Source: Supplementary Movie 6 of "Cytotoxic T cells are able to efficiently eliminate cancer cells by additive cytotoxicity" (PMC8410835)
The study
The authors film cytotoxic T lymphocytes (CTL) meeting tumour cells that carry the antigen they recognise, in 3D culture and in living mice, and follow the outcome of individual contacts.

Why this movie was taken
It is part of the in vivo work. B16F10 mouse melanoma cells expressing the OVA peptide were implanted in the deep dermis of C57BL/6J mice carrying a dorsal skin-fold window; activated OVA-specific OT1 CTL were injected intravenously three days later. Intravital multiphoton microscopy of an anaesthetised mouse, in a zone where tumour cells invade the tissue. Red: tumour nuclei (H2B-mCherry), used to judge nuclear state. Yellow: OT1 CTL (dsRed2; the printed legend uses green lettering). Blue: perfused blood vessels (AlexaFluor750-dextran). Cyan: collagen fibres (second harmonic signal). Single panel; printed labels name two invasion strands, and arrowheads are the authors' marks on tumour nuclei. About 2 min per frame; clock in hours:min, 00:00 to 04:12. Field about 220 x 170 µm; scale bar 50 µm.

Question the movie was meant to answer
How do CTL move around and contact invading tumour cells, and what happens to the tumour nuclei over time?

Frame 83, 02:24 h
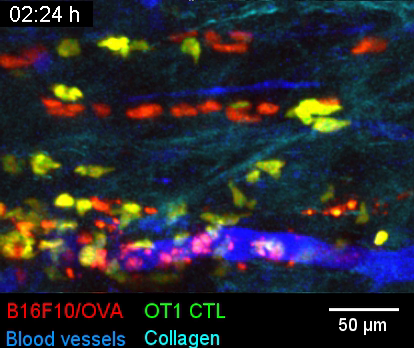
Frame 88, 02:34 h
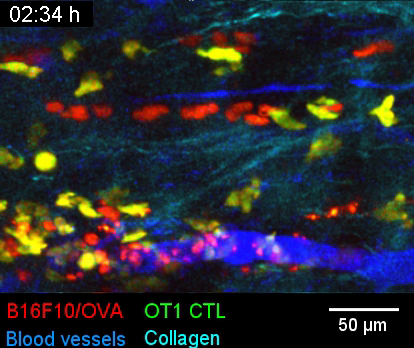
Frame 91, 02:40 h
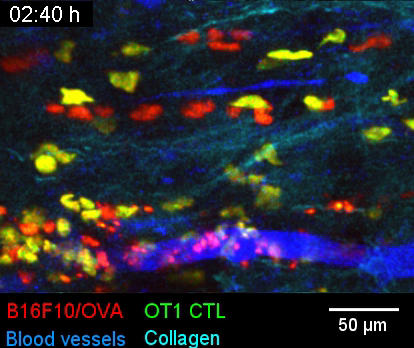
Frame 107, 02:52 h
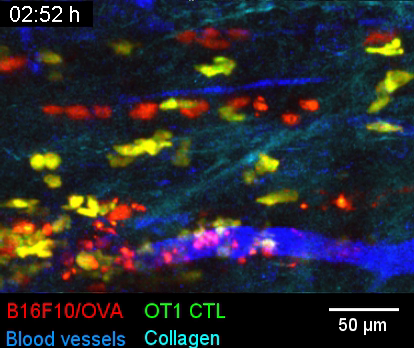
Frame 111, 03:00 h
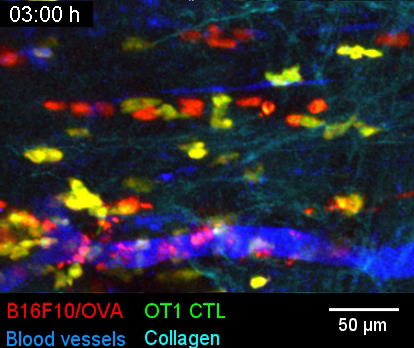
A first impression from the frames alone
Three adjacent tumour cells change nuclear state almost together after hours of tolerated CTL visits. Seen: the upper strand keeps smooth nuclei under repeated CTL visits until about 02:30. One right-end nucleus is then hollowed, and two neighbours are rounded, at least one with a dark centre, by 02:50. The authors mark all three. Most other strand nuclei look unchanged at that time. Known: CTL kill by synapse-delivered granules, and sublethal damage can add up; TNF, Fas ligand or IFN-gamma can also affect neighbours. Inference: such close timing in adjacent cells suggests a shared local cause, such as the same group of CTL visiting all three, diffusing cytokines or shared loss of anchorage. Three independent thresholds reached together by chance would be less likely.

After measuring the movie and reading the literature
Three neighbouring tumour nuclei marked dying within 22 minutes
Three of ten tumour cells in one strand, all neighbours, were marked as dying one after another over about 22 minutes while killer T cells crowded that end, but the source paper already plots this and with only five deaths the grouping cannot be told from chance.

Ten melanoma cells in one invading strand are visited repeatedly by killer T cells. The first reader saw three neighbours change nuclear state together and proposed a shared local cause. The tests this needs mostly cannot be run, and the two that can do not support it. Five deaths placed at random put three within 22 minutes in 16% of draws over the whole movie and 38-57% over its later part. Each cell's own contact does not predict which dies next (P 0.28-0.34 for recent contact, 0.77 for all earlier contact). Both tests are weak with five deaths.

What is seen: the authors mark 3 of 10 cells (8, 9, 10), at 2.52, 2.79 and 2.88 h. Cell 8 is certain: it hollows, sheds a fragment and ends as a compact ball. Cell 10 rounds up and shows a dark spot rarer than in at least 96.7% of 301 control nuclei in 5 of 8 frames. Cell 9 is weak: it had been as round while unmarked, and its dark centre lies within the control range in 6 of 6 frames. Neither 9 nor 10 shrinks much or fragments. The first cited frame is a splice, and frames 96-106 are one repeated picture.

A wave of T cells at the right end is also seen. They cover 15-22% of that band at frames 72-89, against at most 0.2% in the middle. In Fig. 6e this trio has the most contact of 8 contiguous trios at 1.75-2.5 h (1.40 h), although cell 10 gives 0.81 h of it. Contact reached 0.25 h in 4 of 10 cells; three died in the cluster and cell 1 survived. An earlier wave there (frames 34-50) was followed by no deaths at that time, and cell 5 died with the least recent contact of those at risk. So the wave is real; that it caused the grouping is untested.

A diffusing factor fits poorly: cell 7, about 14 µm from cell 8, survives while cell 10 at about 32 µm is marked, and killing in the authors' cultures needs perforin. It is not excluded in vivo; IFN-gamma can kill B16.

The source paper plots these contacts and deaths in Fig. 6e; Supplementary Fig. 6 shows T cell dwell hot spots in another niche. Rapid sequential killing after accumulated hits is already predicted (PMC7386628). No other opened movie tests repetition. What remains is one trio in one strand, plausibly T cell traffic plus chance.

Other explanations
1. Chance alone, about 0.35. For: tests (a) and (b) above; the first three deaths being adjacent among ten cells has probability 0.067, also chosen after the fact. Against: the right-end CTL wave seen just before. 2. Diffusing IFN-gamma or TNF, or FasL, about 0.05. Against: cell 7, about 14 µm from cell 8 at frame 86, survives while cell 10, about 32 µm away, is marked dead; in the authors' 3D culture killing needs perforin, FasL block has no effect and added perforin-deficient CTL add nothing. For: IFN-gamma kills B16 in another system. One spared neighbour does not exclude it and no in vivo blockade exists here. 3. Death spreading from cell 8, or shared loss of anchorage, about 0.05. For: order 8, 9, 10 and nuclear sliding. Against: each has CTL contact shortly before, and cell 7 is spared. Untested. 4. Shape or optical-section change scored as death in cell 9 and perhaps 10, so that there is no cluster of three, about 0.10 as the main explanation (for cell 9 singly about 0.35, cell 10 about 0.15). For: no shrinkage, no fragmentation, splice at frame 83, cell 9's dark centre within control range. Against: authors' scoring; cell 10's dark spot exceeds most controls.

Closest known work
PMC8410835 (opened, source): same cells, contacts and deaths plotted; grouping not discussed. PMC7386628 (opened in part), nearest on mechanism: simulations where targets needing several hits die late and in bursts, 'accumulating hits followed by rapid sequential killing among a subset of contacted targets'; differs in being simulation set against in vitro data. PMC7681101 (opened in part): liver intravital caspase-3 imaging, several CTL on most dying tumour cells, mean accumulated contact 98.9 min; no neighbour timing in the passages read. PMC10368531 (opened in part): CD4 CAR T cell IFN-gamma kills tumour cells at a distance, and IFN-gamma kills B16; different effector cells. PMC7669268 (abstract only): CTL attract CTL through CCL3/CCL4, a possible cause of a local wave. PMC7793284 (abstract only): susceptibility rises with number of CTL contacts. Left as new: only the remark that 3 of 5 deaths are adjacent and within 22 min, which is not statistically established.

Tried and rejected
Per-cell prediction of death from contact: failed. Dark-spot metric on cell 9: within controls, 0 of 6 frames at or below the 5th percentile; on the clear case, cell 8, it gives only the 3.7th and 9.6th percentile in two frames because its hollow frames touch CTL or neighbours, so a negative result for cell 9 is weak. Brightness-variation metric detects cell 8 only moderately (0.24 to 0.31; aspect 1.02 in one usable frame). Contour overlay in a check was drawn upside down and ignored; areas there merge nuclei. Segmentation fails where CTL overlap nuclei and where cell 9 touches cell 7 at frames 83-86, so CTL-free frames only. Contact bars were read by eye (totals within about 0.15 h of the printed ones). My CTL measures are 2D projections; contact depth is unknown.

